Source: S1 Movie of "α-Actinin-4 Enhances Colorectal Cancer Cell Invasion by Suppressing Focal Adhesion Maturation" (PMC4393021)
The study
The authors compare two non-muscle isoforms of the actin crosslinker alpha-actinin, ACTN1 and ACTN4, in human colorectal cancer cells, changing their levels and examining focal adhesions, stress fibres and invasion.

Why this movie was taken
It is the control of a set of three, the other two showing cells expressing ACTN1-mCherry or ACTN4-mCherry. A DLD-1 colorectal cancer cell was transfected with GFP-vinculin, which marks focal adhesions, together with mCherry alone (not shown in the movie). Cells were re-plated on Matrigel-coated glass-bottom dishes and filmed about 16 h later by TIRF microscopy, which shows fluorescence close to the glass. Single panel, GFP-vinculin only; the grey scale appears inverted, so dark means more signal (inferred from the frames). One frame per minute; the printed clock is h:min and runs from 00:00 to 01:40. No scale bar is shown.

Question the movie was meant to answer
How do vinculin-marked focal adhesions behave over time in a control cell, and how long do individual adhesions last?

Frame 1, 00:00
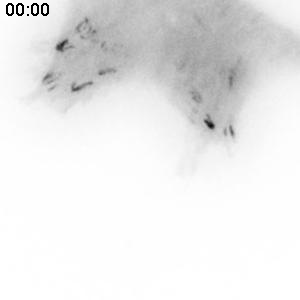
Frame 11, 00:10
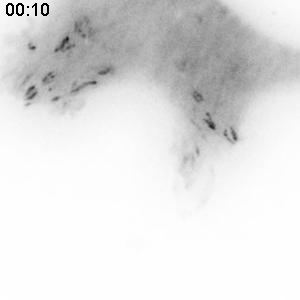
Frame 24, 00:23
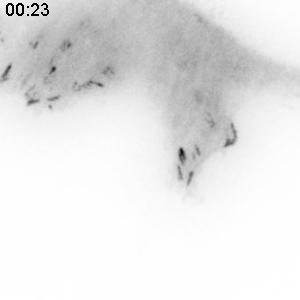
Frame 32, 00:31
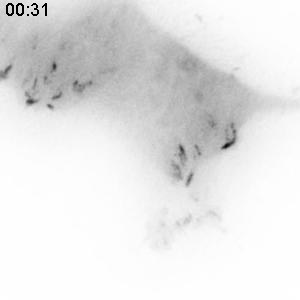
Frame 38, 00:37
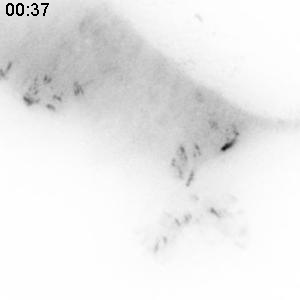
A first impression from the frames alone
A group of old adhesion sites, not only the ring, is reused in nearly the same arrangement. Seen: the ring, the first dense plaque and the bend of the corner hook form a chain at 00:40. At 01:11–01:17 a ring and two compact spots form a similar chain in nearly the same places, although the rear margin has passed over or alongside them and then returned. The plaque site seems to keep a faint patch throughout (00:51–01:02), so it may span the whole recording as the ring does. The hook site looks lost after about 00:56 before a spot appears there near 01:08. Most of the small sideways offset from 00:00 arises early and could be drift. Inference: the ventral membrane or the matrix keeps a map of earlier grip, for example residual integrin clusters, modified matrix or stiff spots. The notes stress one foothold; preserved relative geometry is harder to explain by chance, although the hook is large enough to make its match weaker.

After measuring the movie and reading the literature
One old foothold held; group memory unproven
In one cancer cell, one old foothold kept hold of a scrap of membrane while the cell edge pulled back and brightened within minutes of the edge returning, but of its two supposed companions one was never left and the other matches an old site about as well as chance allows.

When a cell edge withdraws and returns, does it step back onto its old footholds? The first reader saw a ring, a plaque and a hook-shaped adhesion reappear as a similar chain and proposed a stored map of grip. The decisive tests, imaging integrin, talin or matrix at these sites, cannot be run on a vinculin-only movie. What follows rests on three sites at one corner of one cell.

The three members have different histories. Only the ring was left by the body margin, which lay 10 px inside it at f55 and covered it again by f61. The site stayed visible as part of a thin membrane tab, 37-49 grey levels against 10-13 outside. As the margin returned, vinculin rose from 22 to 115 between f61 and f65 while the body dimmed. The plaque was visible in every frame to f80 and the margin never left it. The hook went dark at f53-59; a small spot then returned, but old adhesions within 2 px cover 22-37% of that corner, the plaque-hook distance shortened from 25.8 to 20.2 px, and other new adhesions lay 9-30 px from old sites.

Some results go against simple persistence of the ring. Its signal fell below 12 at f35 and f37, and during retraction it was only 17% brighter than the rest of the tab. Retained membrane is seen; retained adhesion is inferred.

Whole-cell reuse depends on how dark a site must be before a birth counts. At fully dark sites 2 of 14 births hit old sites against 1.10 expected (p=0.31), then 4 of 24 against 2.22 (p=0.13). Admitting dim sites gives 14 of 40 against 5.97, none of 300 draws as high. So births at dim old sites do exceed chance in this cell. I read that as faint remnants or flickering adhesions re-brightening, which I did not separate event by event; a weak map is not excluded. Neither other movie shows significant reuse (S2 17/41 against 13.07, p=0.077; S3 too few). The ACTN1 movie keeps a speck behind a retreating body, but it creeps and is never re-covered.

The best reading is local retention followed by re-brightening at the ring, about 65% likely. The nearest opened work shows filopodial adhesions maturing, with more vinculin, when a lamellipodium overruns them (PMC4167701). What is left as new is one older ring site doing so after rear withdrawal. The source paper, in Fig 3 and the text read, treats one rise and fall per adhesion and does not mention reuse; Figs 2, 4 and S1 Fig hold no time-lapse data.

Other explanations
1. Stored map at several sites (modified matrix, integrin clusters with no visible vinculin), about 15%. For: 14/40 vs 5.97 at cutoff <13; hook spot dark f53-59 then back. Against: no significant excess at darker cutoffs (p=0.31, 0.13); 0 of 2 other movies; hook leg changes length; several births off old sites. Small counts cannot exclude a weak effect.
2. Flicker of continuing adhesions across threshold explains the <13 excess, about 60% for that statistic. For: excess shrinks with a darker cutoff. Against: not resolved event by event.
3. Fixed matrix lump under the ring, about 15% and not exclusive. For: ring form, fixed place. Against: nothing measured; no matrix image.
4. Podosome-like or reticular adhesion at the ring, about 10%. For: ring shape, long stay. Against: reticular adhesions lack talin1 and paxillin (PMC10225744) while this site recruits strong vinculin; no actin or clathrin channel.
5. Drift, focus or display scaling as the whole cause, about 3%. Field brightness does fluctuate, but the ring rises while the body falls.
6. Chance for the hook spot, about 60%: coverage 12-37% for one hit.

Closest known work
Nearest opened: PMC4167701 (passages). Same: adhesions outside the lamellipodium mature when overrun by the advancing edge, and vinculin is higher in those contacted by the lamellipodium. Different: new filopodial beta3-integrin adhesions in fibroblasts on fibronectin. Left as new: an older ring-shaped site left outside a withdrawn margin and re-brightening on return, in a colorectal cancer cell on Matrigel, n=1.
PMC10225744 (opened, passages). Same: long-lived adhesions. Different: alphavbeta5/clathrin, lacking usual focal-adhesion markers.
PMC7614879 (abstract opening only). Same: retraction fibres keep a memory of interphase shape. Different: mitosis.
PMC6639384 (abstract opening only). Same: about 40% of paxillin and vinculin stay in an adhesion over half an hour. Different: no retraction or reuse.

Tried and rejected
Nearest-ended-track test: strongly positive in S1, not used as proof because a flickering adhesion splits into several tracks. First strict test: dark cutoff of 7 excluded the hook itself, so it was replaced by a cutoff sweep. Planted-spot control: too easy to count as a power test. Ring shape match f12 vs f62-98, 0.80-0.88, against up to 0.84 for other adhesions: not specific. Speck registration: too noisy, only bounds drift. High-gain sheets bleached the inverted images, redone in Python.

